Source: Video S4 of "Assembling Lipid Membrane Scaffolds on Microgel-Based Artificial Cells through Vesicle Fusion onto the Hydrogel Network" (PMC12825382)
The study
The authors make alginate hydrogel beads of about 100 µm by microfluidics as cell-free artificial cells, incubate them with lipid vesicles about 120 nm wide, and test the structure and properties of the lipid coating that forms on them. No living cells are filmed.

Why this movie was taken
It is a fluorescence recovery after photobleaching (FRAP) experiment on a newly made coating. The bead was coated with vesicles of DOTAP (positively charged) and DOPE (neutral, cone-shaped) in a 1:1 molar ratio. Yellow is the fluorescent lipid in the coating, most likely rhodamine-PE (0.3 mol %), the label the methods call typical; the alginate itself is not described as labelled here. A region of the coating was bleached at 100% laser power. Single-panel confocal view; the printed clock (read as h:min:s) runs from 00:00:00 to 00:04:50, which over 30 frames is about 10 s per frame. Scale bar 20 µm.

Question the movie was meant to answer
What happens over time to the fluorescence in the bleached part of the coating, and in the rest of it?

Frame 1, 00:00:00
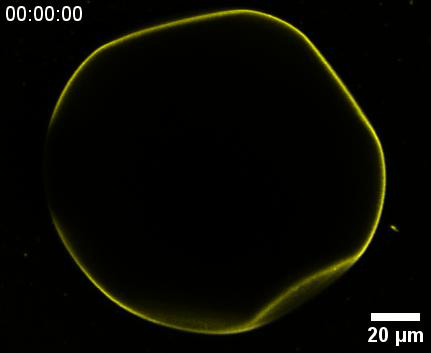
The system is a cell-free artificial cell: an alginate hydrogel bead wrapped in lipid. Alginate is a polyanion, so cationic DOTAP should hold the vesicles on the gel by electrostatic attraction. Cone-shaped DOPE favours the strongly curved intermediates of membrane fusion, so it probably helps adsorbed vesicles merge. The experiment asks whether they did merge. In a continuous fluid membrane, unbleached labelled lipids would diffuse into the bleached region from its edges while bleached ones mix outward. In a layer of separate, stuck vesicles, each lipid would stay confined and the gap would remain dark.

The coating has already been bleached. The labelled lipid forms a thin rim around a bead about 140 µm across, but along roughly 35 µm of one side (about 44 µm between the half-bright points) it is almost dark. A faint trace still follows the bead's contour there, so the coating is probably still in place with its dye destroyed, rather than torn away. The rim fades in gradually at both ends of the gap, which could reflect the spread of the laser or early lipid exchange; one frame cannot separate these. One flank stays only about half as bright as the far rim, so the coating's signal is uneven, perhaps from surface slope or coating thickness. The dark core shows that little labelled lipid has entered the gel. Opposite the gap, the coating follows a dent in the bead, its hazy sheet probably a surface sloping through the optical section.

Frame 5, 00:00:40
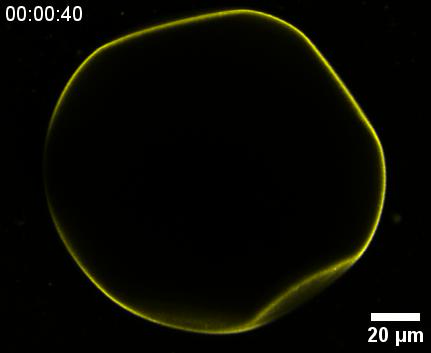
Labelled lipids are moving along the coating into the bleached region, which points to a fluid, connected membrane. Signal advances inward from both ends of the gap, shortening its darkest stretch from about 35 to roughly 27 µm in 40 s, while the middle hardly changes. At the same time the bright coating just outside the gap loses about a tenth of its signal on each side. Gain inside and loss outside together are what diffusion requires, as bright and bleached lipids trade places across the edges. If the bleach is a tall strip, this progress suggests a diffusion coefficient of very roughly 0.5–0.8 µm²/s. That is several-fold below the 4 µm²/s measured for continuous bilayers on neutral polyacrylamide gel (PMC10530932), perhaps because charged alginate drags on the lipids.

Stuck, unfused vesicles should not pass lipid over such distances; on polyacrylamide, spots that probably held unruptured vesicles did not recover (PMC10530932). Fresh vesicles landing from solution, or dye recovering in place, should brighten the whole gap rather than its edges first. The distant coating keeps its shape and does not dim (it brightens by about 5%, probably an imaging effect), so imaging causes little bleaching, and the core stays dark, so lipid travels along the surface rather than through the gel.

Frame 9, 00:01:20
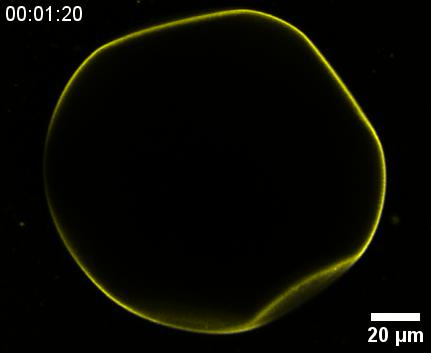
Labelled lipid keeps spreading into the bleached coating and is now reaching its middle, where the faint trace has become a dim but continuous line joining the two ends. No sharp front moves in: brightness still falls smoothly from each end to a minimum near the centre, and the darkest stretch has shrunk to about 21 µm. With the two flanks as a reference, because no pre-bleach image is shown, the middle has regained only about 7% of its lost signal. This fits diffusion, in which lipids must cross about 20 µm to reach the middle: a one-dimensional strip model with 0.8 µm²/s also predicts about 7% by 80 s. The dim centre therefore need not mean trapped lipid. Lipid may also arrive from coating above and below the optical section.

Elsewhere, the coating keeps its shape and does not dim. A tiny bright spot on the dent stays in place throughout, probably a stuck vesicle or aggregate that has not merged with the fluid layer. A few faint particles drift in the surrounding solution, but none visibly lands in the gap, so delivery from solution remains unlikely as the main source of recovery.

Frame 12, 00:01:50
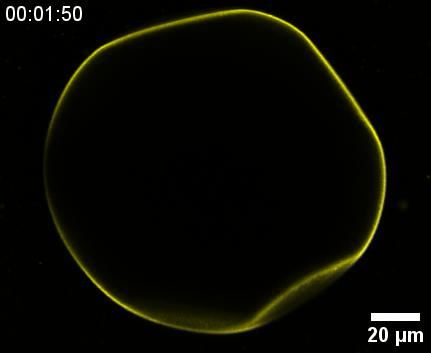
Labelled lipid continues to exchange along the coating. The middle of the bleached stretch rises from about 7% to 10% of its lost signal in these 30 s and remains the dimmest part of the rim, with signal still climbing smoothly toward both ends. Recovery across the inner gap keeps close to its earlier pace, so there is no clear slowing yet. Diffusion into a wide gap predicts this: the middle waits until lipid has travelled in from the edges, then brightens steadily, while the steep edges soften first. The darkest stretch narrows from about 21 to 17 µm, and the strip model with 0.8 µm²/s predicts about 11% at the centre. Nothing here calls for an immobile fraction, though the recovery is too early to rule one out.

The distant coating and its dent do not visibly change, so the gel is a stable support while lipids flow over it. The bright spot on the dent also holds its place, consistent with an anchored vesicle or aggregate. A faint particle beside the bead drifts along without attaching.

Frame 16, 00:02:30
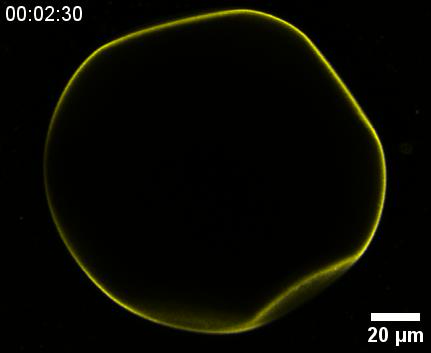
Labelled lipids are still mixing through the bleached coating, and the dip in fluorescence is becoming shallower. Its middle rises by about a third over these 40 s, from roughly 10% to 15% of the lost signal, and forms an unbroken line that blends into the brighter rim at both ends. Recovery in the middle is at least as fast as before, because lipid entering from the two sides now overlaps there. The dip has no sharp edge, and the coating just outside it has lost about a fifth of its starting signal on one side and a seventh on the other, as expected if bleached lipids are spreading outward into the flanks. The strip model with 0.8 µm²/s predicts about 17% at the centre, so slow, incomplete recovery is still compatible with a largely mobile coating. There is no plateau yet from which to judge an immobile fraction.

The far coating shows no lasting change, which fits a large reservoir of unbleached lipid supplying the gap. A faint, ring-like particle, possibly an out-of-focus vesicle, drifts beside the bead without attaching, so there is still no visible delivery from solution.

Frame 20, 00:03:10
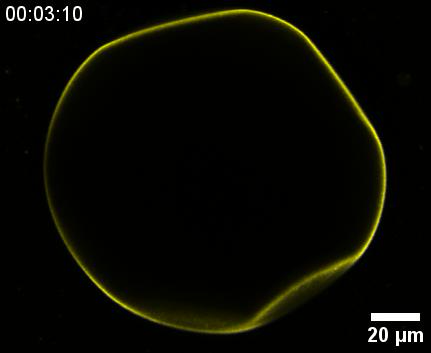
The labelled lipids are still evening out along the coating at an undiminished pace. The middle of the bleached region climbs from about 15% to 22% of its lost signal over these 40 s, a small change by eye but many times the frame-to-frame variation, and the rim still dims smoothly toward it from both sides. The strip model with 0.8 µm²/s predicts 22%, so the coating behaves as lipid diffusing freely through a connected layer, with no sign yet of a plateau caused by immobile lipid.

The dip stays centred within about a micrometre of the original gap, which fits random lipid exchange from both sides rather than the membrane sliding as a sheet. Meanwhile, the ring-like particle travels nearly 30 µm past the opposite side of the bead in a fairly steady direction, probably carried by slow flow, and does not attach. The solution therefore moves without visibly displacing the coating, whose dent and bright spot also hold still, as expected for a membrane anchored to the gel.

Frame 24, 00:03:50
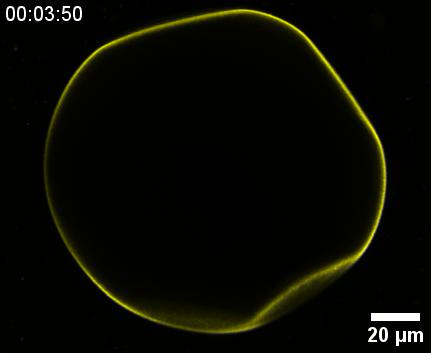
Lipid exchange continues: over these 40 s the middle of the bleached stretch rises from about 22% to 27% of its lost signal. The gain is hard to see by eye but well above the variation between frames. The middle stays the dimmest part of a continuous rim, and the flanks are now losing signal only slowly, because the difference that drives net flow has become smaller. No plateau can be claimed.

The estimate depends on the bleach being a tall strip, for which 0.7–0.8 µm²/s reproduces the middle's recovery. For a round patch, fed from all sides, about 0.4 µm²/s would do nearly as well, so the shape of the bleach leaves the coefficient uncertain about twofold. Neither shape requires trapped lipid so far.

The far coating does not dim. A 35 µm round patch would be only about 2% of the bead's surface, and a strip somewhat more, so the reservoir should lose little. The ring-like particle drifts on by more than 20 µm in the same direction, growing fainter and more blurred, without attaching.

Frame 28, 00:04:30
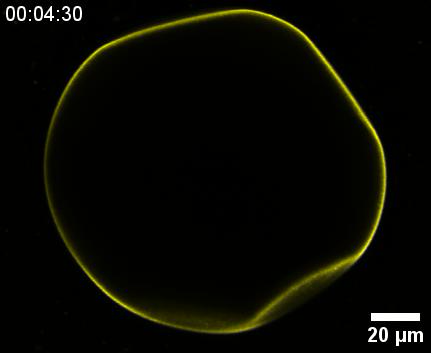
Labelled lipid is still entering the bleached coating, somewhat more slowly. The middle gains only from about 27% to 31% of its lost signal in these 40 s, too little to notice by eye but a rise that the sequence of frames supports, and it is still the dimmest part of an unbroken rim. The strip model with 0.8 µm²/s predicts 30%, so the slowing is what free diffusion would give and is not evidence of a plateau.

The shape of the dip is telling. Lipids locked in place would keep the original bleach profile, but the nearly dark gap has become a smooth slope whose lowest point is about half as bright as its flanks, and the flanks have lost a fifth to a quarter of their own signal. Much of the labelled lipid is therefore probably mobile in a connected membrane, as expected if many vesicles have fused. A smaller immobile fraction could still hide under this slope; ruling it out needs longer recording.

Small particles shift in the solution beside the bleached side without visibly attaching, while the distant coating keeps its shape and shows no sustained dimming.

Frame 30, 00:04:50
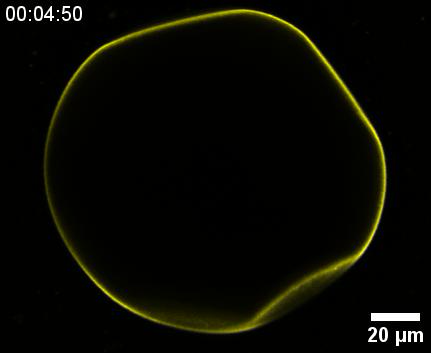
The lipid coating is still recovering as the recording ends: the middle of the bleached stretch rises slightly again, reaching about a third of the signal it lost. Recovery is therefore real but far from complete. Labelled lipid forms an unbroken rim where there was a dark gap, yet the middle has only about half the brightness of its flanks.

Unfinished diffusion across so wide a bleach explains most of this dip. The middle has not levelled off, and a strip model with 0.7–0.8 µm²/s follows its recovery without any immobile lipid. Some lipid may still be held back, for example DOTAP-rich patches gripped by the alginate, a slowed gel-facing leaflet, or vesicles only partly fused. Hemifused vesicles, sharing outer but not inner leaflets, could also pass some label sideways, so this movie supports lateral continuity without proving complete fusion or a single bilayer.

The distant coating, the dent and its bright spot remain stable, so the gel still holds the fluid layer in place without sustained dimming.

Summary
The artificial cell is an alginate bead whose negative charge probably holds a coating of cationic DOTAP and cone-shaped DOPE, a lipid that favours fusion. At 00:00:00 the coating's labelled lipid has been bleached along about 35 µm, leaving only a faint trace. By 00:00:40 signal had advanced from both ends, shortening the darkest stretch to about 27 µm, and by 00:01:20 a dim, continuous line joined them. The middle then brightened at a fairly steady pace, from about 7% of its lost signal at 00:01:20 to 22% at 00:03:10 and about a third at 00:04:50, slowing only a little near the end. It was still the dimmest part of an unbroken rim. Meanwhile the coating just outside the gap lost a fifth to a quarter of its signal.

This edge-first recovery, with matching loss in the flanks, fits lipids diffusing through a connected fluid layer, with a coefficient of roughly 0.5–0.8 µm²/s if the bleach was a tall strip, or about 0.4 if it was a round patch. The distant coating and its dent stayed stable, and the core stayed dark, so the gel supports the layer while lipids move along its surface.

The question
Fluorescence in the bleached coating recovers clearly but incompletely within 290 s. It returns from both ends first (00:00:40), reaches the middle by 00:01:20, and leaves a smooth dip at 00:04:50, about half as bright as its flanks and still filling. The rest of the coating shows no sustained dimming; only the flanks next to the gap fade, as expected if bleached lipid mixes outward.

The movie answers what happens to the fluorescence clearly; comparing 00:00:00, 00:01:20 and 00:04:50 shows it. In another bleached bead from the same study, whose coating is not identified here, the gap keeps sharp edges for 290 s and brightens only weakly and evenly, so softening edges are not an automatic result of the method. The movie answers only partly what recovery means: lateral lipid mobility is well supported, but the mobile fraction, complete vesicle fusion and a single bilayer are not established. No pre-bleach frame or plateau is shown, so percentages rest on the flanks as reference.

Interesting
1. The middle stays dim at 00:04:50. It is still brightening, and diffusion alone nearly reproduces its course, so unfinished diffusion is the likelier cause; alginate may also slow the gel-facing leaflet. On neutral polyacrylamide gel, continuous bilayers gave about 4 µm²/s (PMC10530932), several times faster. Confidence in the dip is high, in unfinished diffusion moderate, in leaflet drag low. Longer recordings with different bleach widths would separate slow diffusion from an immobile fraction; quenching only the outer leaflet's dye, then repeating FRAP, would test the inner one.

2. A bright spot on the dent holds its position throughout, while lipids move elsewhere in the coating. It may be an unfused or hemifused vesicle, or an aggregate. Confidence is high that it persists, low about its identity. Bleaching the spot alone would show whether it exchanges lipid with the layer; a vesicle content dye would show whether it is still closed.

3. Particles pass the bead without visibly attaching. If they are DOTAP vesicles, the cationic coating may repel them, making coating self-limiting. This is speculative, as few particles pass and they are unidentified. Adding vesicles with a second dye, at varied salt, and measuring zeta potential would test it.

